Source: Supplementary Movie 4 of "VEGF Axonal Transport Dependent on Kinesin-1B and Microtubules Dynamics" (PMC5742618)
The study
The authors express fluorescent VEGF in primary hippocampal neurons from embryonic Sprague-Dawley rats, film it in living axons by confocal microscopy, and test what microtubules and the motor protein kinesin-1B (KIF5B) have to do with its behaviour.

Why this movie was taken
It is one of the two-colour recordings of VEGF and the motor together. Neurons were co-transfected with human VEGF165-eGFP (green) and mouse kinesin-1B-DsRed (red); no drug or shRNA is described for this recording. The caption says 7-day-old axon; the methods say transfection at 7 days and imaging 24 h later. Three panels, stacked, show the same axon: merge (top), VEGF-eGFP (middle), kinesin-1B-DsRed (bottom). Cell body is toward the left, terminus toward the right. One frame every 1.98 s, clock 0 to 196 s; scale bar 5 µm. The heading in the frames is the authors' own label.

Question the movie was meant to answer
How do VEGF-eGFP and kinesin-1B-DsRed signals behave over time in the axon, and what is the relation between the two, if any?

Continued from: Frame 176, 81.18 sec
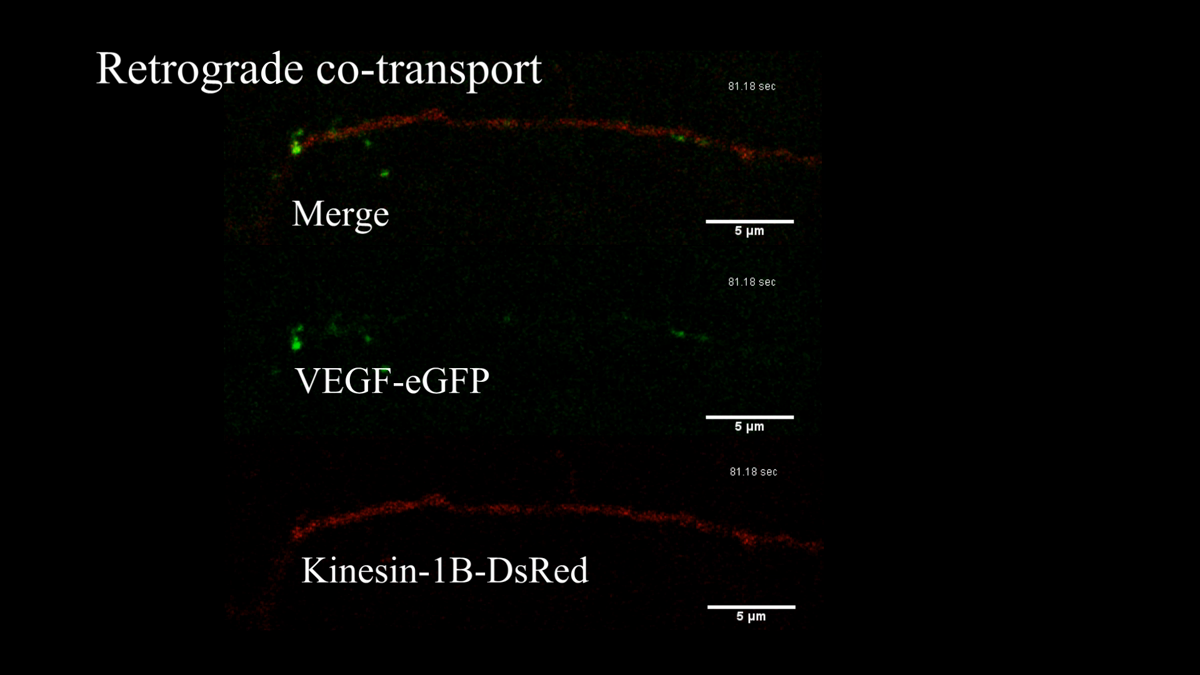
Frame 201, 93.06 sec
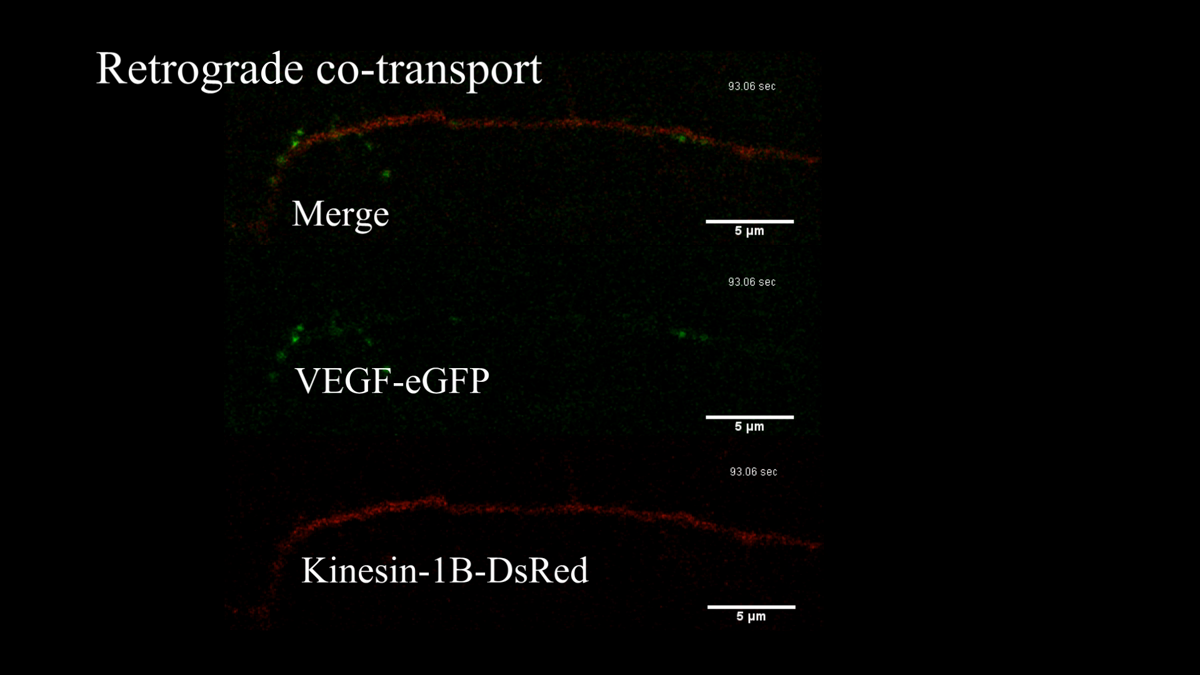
The brightest VEGF carrier works itself free of the parked proximal pair and rounds the bend toward the cell body. It stretches along the axon around 85–87 s, then separates, covering about 1 µm by 91 s (roughly 0.1 µm/s). The bend therefore slowed dynein-driven transport without blocking it. The punctum left behind is most likely the inner member of the pair, previously merged with the carrier's signal, although part of the carrier could have split off. The carrier dims sharply, probably by changing focus.

Kinesin-1B leaves the bend with the cargo. Its spot there disappears and a dimmer rise moves on at the carrier's new positions, with DsRed and VEGF falling in similar proportion. The axon beyond the bend holds little soluble motor, so this is among the clearest views of shared movement, despite the change of focus.

The leading carrier reappears ahead with little net movement, so its earlier fading did not mean it had left. In the mid-axon, the faint carrier resumes, covering about 3 µm inward with a diffuse DsRed rise. The distal group stays parked.

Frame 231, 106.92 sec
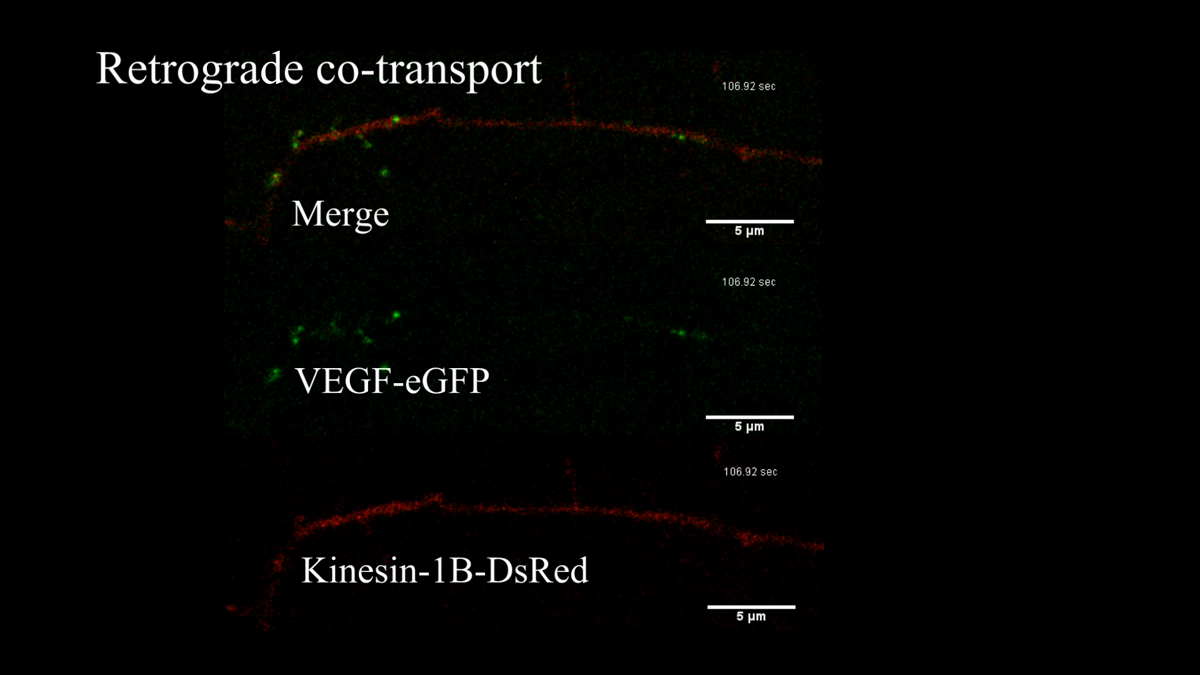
The VEGF carrier that had been creeping faintly through the mid-axon comes into clearer view and joins the cargoes near the bend, so delivery toward the cell body continues behind the leading ones. It covers about 3.4 µm in all: roughly 1.4 µm by 99 s, a near-pause until 103 s at the kinked, kinesin-rich stretch, then about 1.9 µm in 4 s (about 0.5 µm/s), consistent with dynein freed from a local obstacle. It is most likely the carrier that left the side-branch base after 51 s, since a faint, nearly continuous path connects them. It brightens late, probably by coming into focus. A DsRed rise accompanies it between 95 and 103 s, relatively strong for so dim a VEGF signal, although the motor-rich kink adds to it.

Beyond the bend, the originally brightest carrier creeps about 1 µm inward (0.07 µm/s) and closes up on the nearly stationary leading one, forming an elongated pair.

Kinesin-1B moves inward with this carrier and forms a spot overlapping the pair, clearest at 107 s. That renews the case for motor riding on these carriers. The parked bend pair and distal group hold still.

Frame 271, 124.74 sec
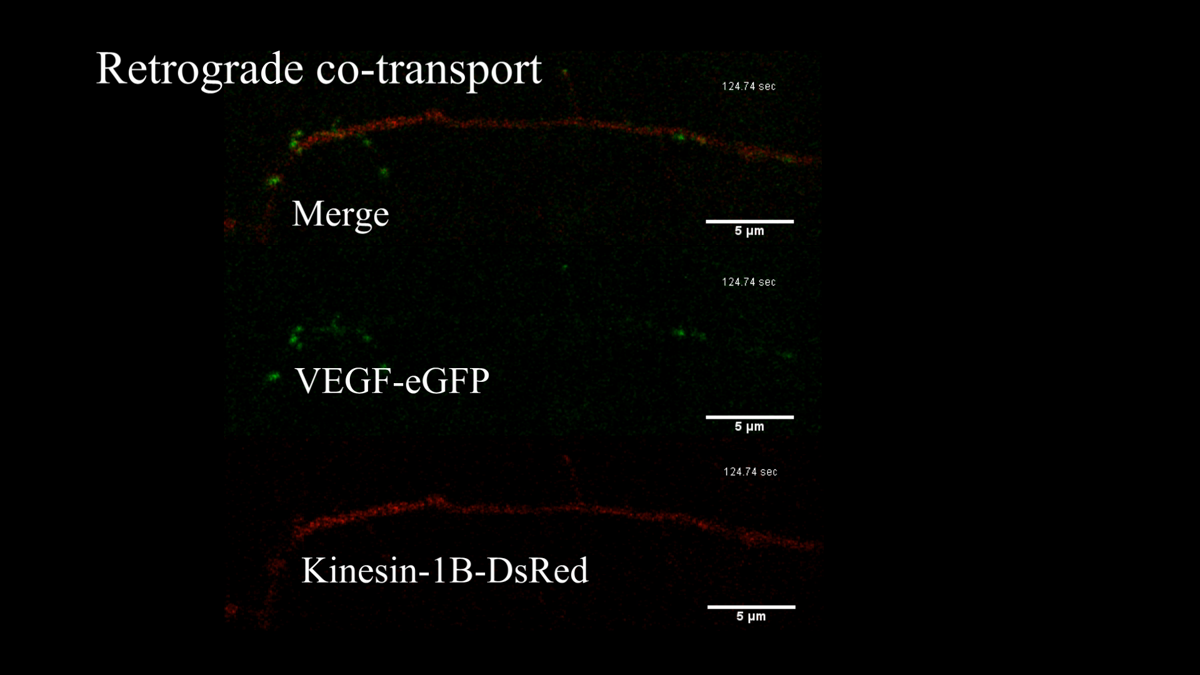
VEGF now travels in two directions. In the shaft, the newest mid-axon carrier makes one sustained retrograde run, about 6 µm in 18 s with no clear pause. It peaks near 0.5 µm/s between 109 and 113 s while passing the stationary dim neighbour, continues at about 0.3 µm/s, then reaches the parked pair at the bend, where three lobes are packed together. This is consistent with dynein; crowding or curved tracks at the bend may hinder cargo.

Meanwhile a faint VEGF carrier leaves the base of the thin side branch and climbs to near its tip. It moves fastest at 109–113 s (about 0.4 µm/s), slows, and arrives by about 123 s after nearly 3 µm. If the branch's microtubules point plus-end outward, a kinesin would be the natural engine. DsRed is weakly raised at the carrier at 111–113 s and at the tip on arrival, but the tip held motor beforehand.

A weak DsRed trace follows the shaft carrier's run, no stronger than eGFP bleed-through might give, so a motor passenger is unproven there. Beyond the bend, the two leading carriers stall with their kinesin spot. Fresh cargo enters from the terminus: a faint distal signal shifts inward by 1–2 µm after about 115 s.

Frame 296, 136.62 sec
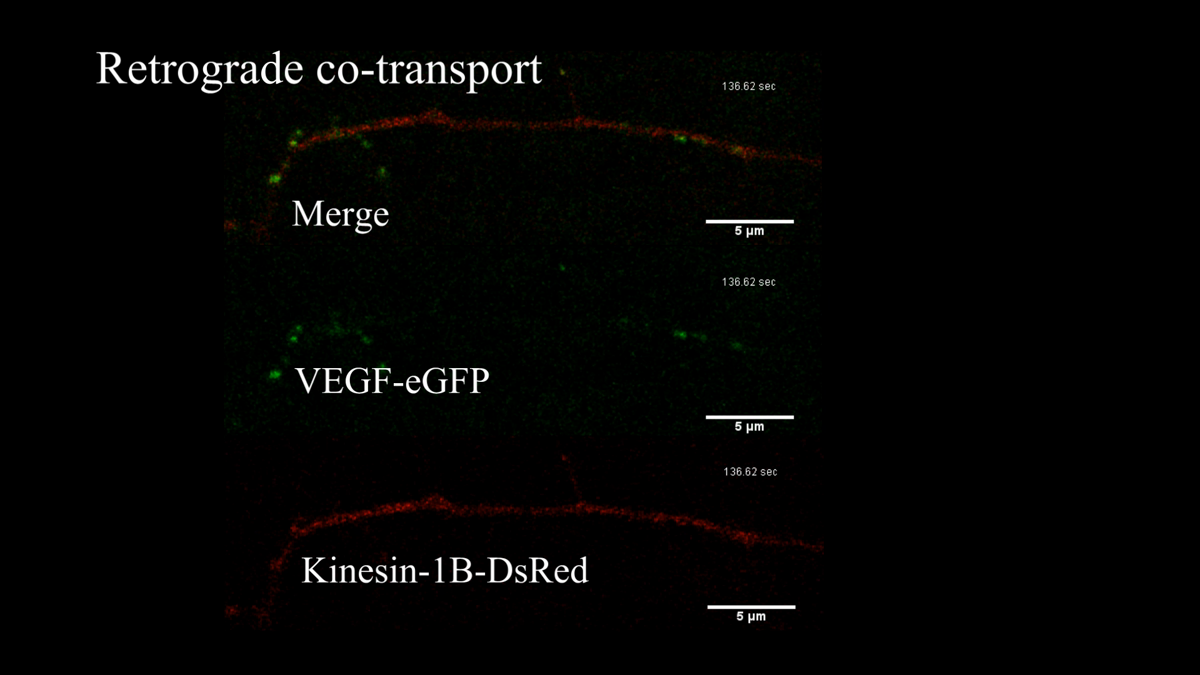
A fresh VEGF carrier is now clearly travelling in from the terminus, confirming the earlier suspicion. It covers about 3 µm toward the cell body in 12 s, mostly at 0.15–0.4 µm/s without a clear stop. This is plausible for dynein working against some resistance.

Kinesin-1B shows two things here. A thickening on this stretch stays almost fixed, possibly a varicosity, and brightens as the carrier overlaps it around 132–135 s. In addition, a weaker DsRed rise travels with the carrier, approaching the thickening from the terminus side and starting to emerge from it inward. The overlap is therefore partly an encounter with a stationary motor-rich site and partly, most likely, motor arriving and leaving with the cargo.

VEGF that reached the side branch's tip shifts only slightly with the kinesin there as the branch sways, so that cargo is now probably parked. At the bend, the third VEGF lobe is no longer distinct. A faint VEGF punctum slips around the bend by about 137 s, so the mid-axon carrier has probably moved on rather than merged. The leading pair beyond it stays stalled, so its kinesin overlap adds no evidence of shared movement.

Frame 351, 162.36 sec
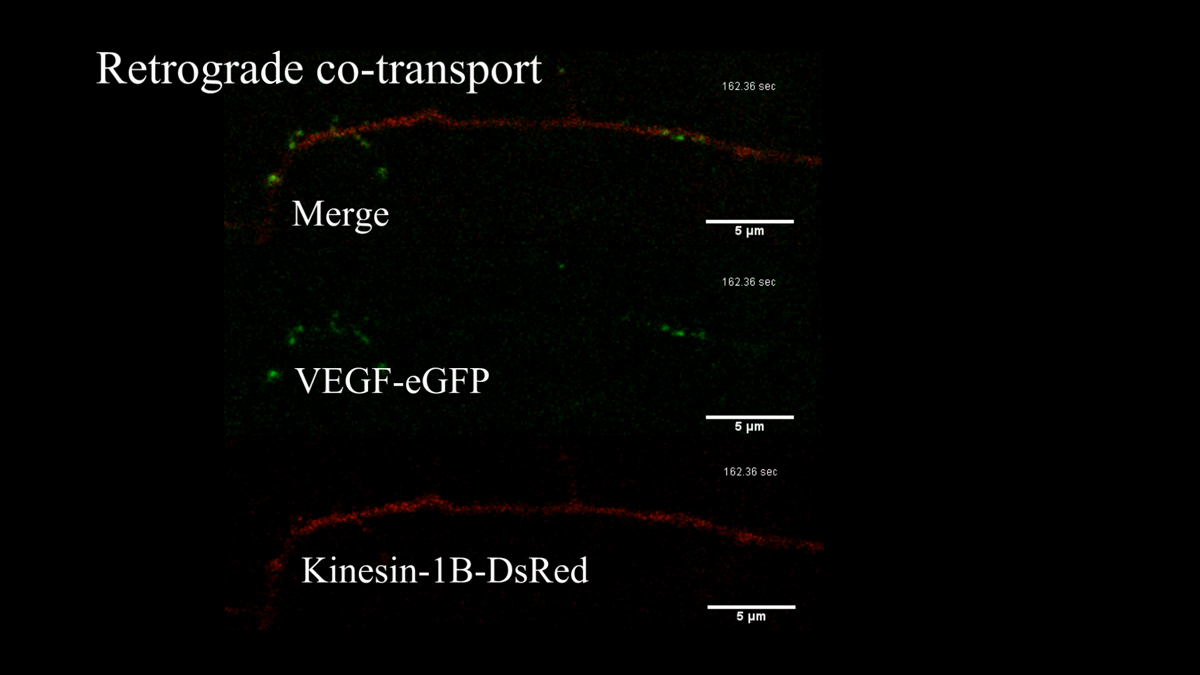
The VEGF carrier from the terminus threads its way past the parked distal cargoes, covering about 4 µm toward the cell body in 26 s. It moves at roughly 0.15–0.25 µm/s, passing the dimmer parked punctum by about 148 s and drawing level with the brighter one around 152 s. There it sits side by side on the other edge of the axon, nearly stalls until 156 s, then emerges about 0.9 µm ahead. Both parked puncta keep their places, so this is most simply overtaking, probably by dynein on a neighbouring microtubule, with crowding slowing the pass.

Kinesin-1B gives one of its clearest examples of co-movement here. A distinct DsRed spot leaves the fixed distal thickening and moves inward with the carrier from about 139 to 150 s, strong relative to the carrier's modest VEGF signal. The brighter parked VEGF punctum has little DsRed excess, which argues against simple bleed-through. The thickening stays behind, strengthening its reading as a motor-rich site. After 156 s the carrier's DsRed rise is hard to separate from the shaft.

Beyond the bend, a faint VEGF punctum nears the stalled leading pair by about 145 s and is then indistinguishable from it, probably the mid-axon carrier catching up. The side-branch cargo is still parked.

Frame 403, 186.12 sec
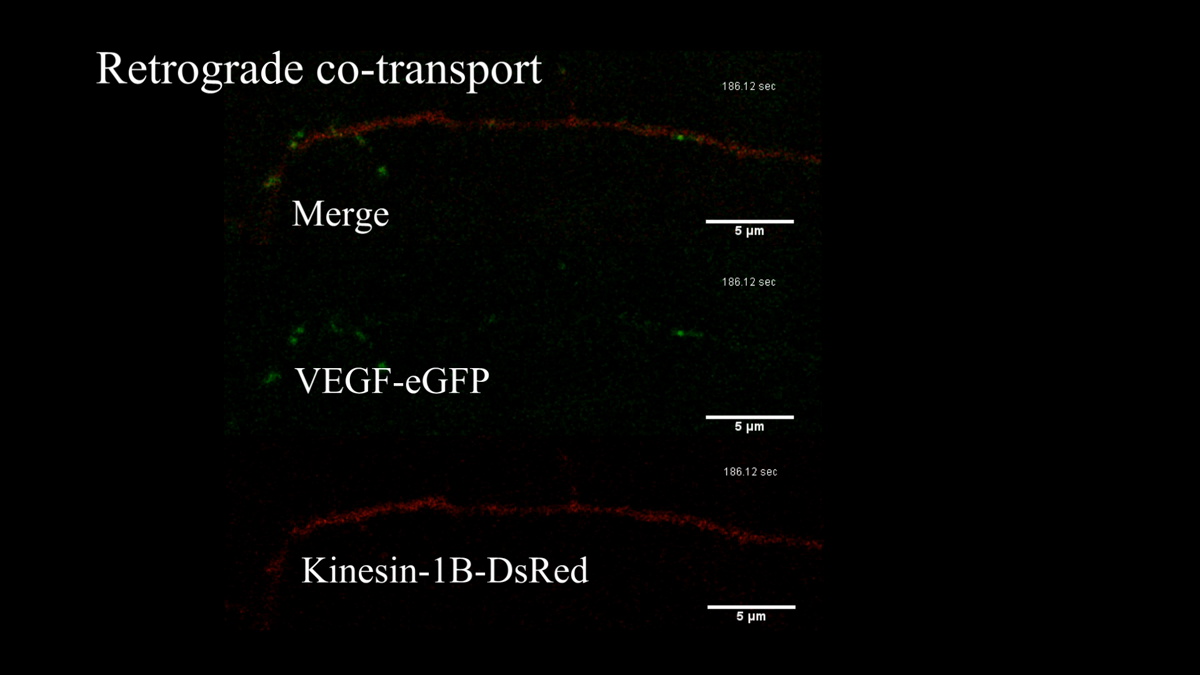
The VEGF carrier that threaded past the parked distal cargoes now makes the longest continuous run of the movie, nearly 10 µm toward the cell body in 24 s. It starts at about 0.2 µm/s, accelerates after 168 s to 0.5–0.6 µm/s, and slows to about 0.3 µm/s after 182 s. The acceleration in clearer axon fits dynein freed from crowding or opposing motors. It crosses the side-branch base without an evident stop, so the place where an earlier carrier stalled is not an obligatory barrier. Its fainter, blurred signal could reflect motion or focus.

Kinesin-1B shows no distinct peak keeping pace with this run. A weak DsRed rise near the carrier at the end is no stronger than the soluble pool's unevenness, so a motor passenger remains unproven.

Beyond the bend, the leading VEGF pair stays put until 182 s, then stretches and dims as its kinesin spot becomes more diffuse. It may be starting to move inward, but the side-branch cargo dims too, so defocus is possible.

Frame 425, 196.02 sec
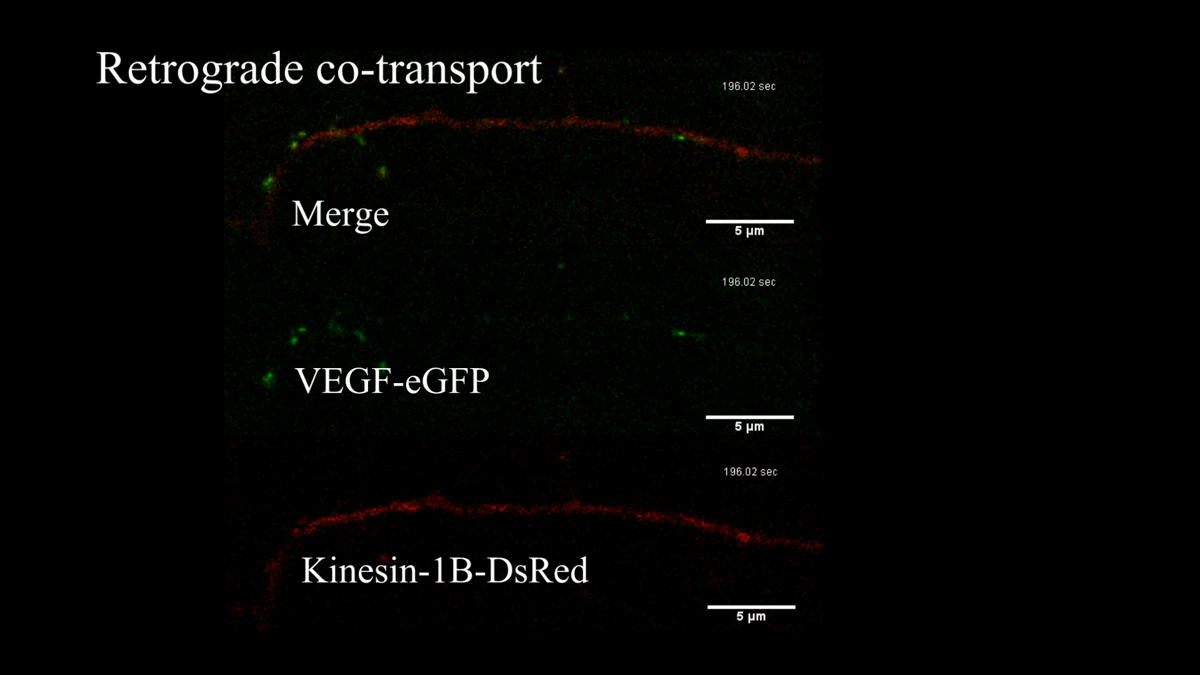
The leading VEGF cargoes beyond the bend do not break into a run. They draw back into a compact, brighter spot by 192–194 s, only about 0.3 µm closer to the cell body, so the earlier stretching was probably a brief tug between motors or against a tether, or a change of focus. Kinesin-1B stays over them as they regroup and weakens only in the last frame; so small a shift adds little to the evidence of shared movement.

The long-distance carrier has stalled in the mid-axon, where it stays faintly visible to the end with no net advance after about 188 s. Its run therefore ended in a pause, not in an evident loss. The faint VEGF punctum between the side branch and the distal pair becomes clearer again at 194–196 s but has not moved. The bend pair, distal pair and side-branch cargo remain parked, the last still overlapping kinesin-1B.

Overall, the movie shows saltatory VEGF transport, mostly inward and probably by dynein, with one outward run into the side branch. Kinesin-1B moves with the originally brightest carrier throughout and with parts of the other carriers' runs. The fastest late runs remain unproven, and shared movement does not show binding or what the motor does.

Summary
Neurons package VEGF into membrane carriers. In axons generally, kinesin-1 moves cargo outward and dynein moves it inward. In this axon, several VEGF carriers travel toward the cell body in stop-and-go runs, while others stay parked. The brightest creeps about 3 µm by 73 s, often below 0.1 µm/s, reaches the bend by 81 s, rounds it at 85–91 s and largely stalls after 107 s. A second carrier moves in bursts near 0.5 µm/s, meets the first at 61 s and slips past by 67–73 s. A third, most likely one carrier throughout, travels about 24 µm from the distal axon to the bend by 123 s, pausing at the side-branch base at 40–51 s. A fourth enters from the terminus after about 115 s, runs nearly 10 µm at 162–186 s, then stalls. One faint carrier goes the other way, from the branch base to the branch tip at about 107–123 s. Dynein is the probable inward engine but is not labelled. Changing speeds suggest tethers, crowding or opposing motors. Kinesin-1B fills the shaft, probably as a mostly soluble pool, with local enrichments, some moving with cargo and others fixed.

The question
The movie largely answers this. Discrete VEGF carriers move intermittently, mostly inward, and kinesin-1B forms local rises that move with them. The best case is the brightest carrier, whose kinesin spot follows it from 0 s, around the bend at 85–107 s, and into its final stall. Rises also travel with the second carrier (16–57 s), the distal one (8–38 s) and the one from the terminus (139–150 s). For these, DsRed relative to eGFP is mostly above that of VEGF puncta lying off the shaft, clearly so for the brightest carrier and at 139–150 s. Bleed-through is therefore an unlikely full explanation, although no single-label control was available here. The fast runs at 105–123 and 168–182 s show only traces that bleed-through could explain. Overlap alone remains weak evidence, because fixed kinesin-rich sites exist, such as the distal thickening. Retrograde co-movement is thus supported for several carriers; physical binding, and any role for the motor, are not shown.

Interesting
First, nearly all clear runs are inward even though an outward motor is overexpressed and appears to ride along. It may be inactive or overpowered, or it may help: in worm neurons, impairing kinesin-1 slows dense-core vesicle transport in both directions (PMC11423817). VEGF carriers need not follow that rule. The inward bias is well supported here, but one axon is a small sample. Dynein inhibition and a kinesin mutant that cannot walk, filmed on the same cargo, would test this.

Second, carriers pass slower or parked ones (61–73 and about 148–160 s), suggesting separate microtubule tracks and cargo-specific restraint. I am fairly confident about both, since the parked puncta keep their places. Super-resolution imaging with labelled microtubules and faster tracking would help.

Third, a VEGF carrier enters the side branch and parks near its kinesin-rich tip from about 123 s to the end. Arrival is seen, peaking near 0.4 µm/s, but the engine and purpose are guesses. The tip could be a delivery or release site. A pH-sensitive VEGF reporter and labelled microtubule plus ends would distinguish release from parking and show the track's polarity.

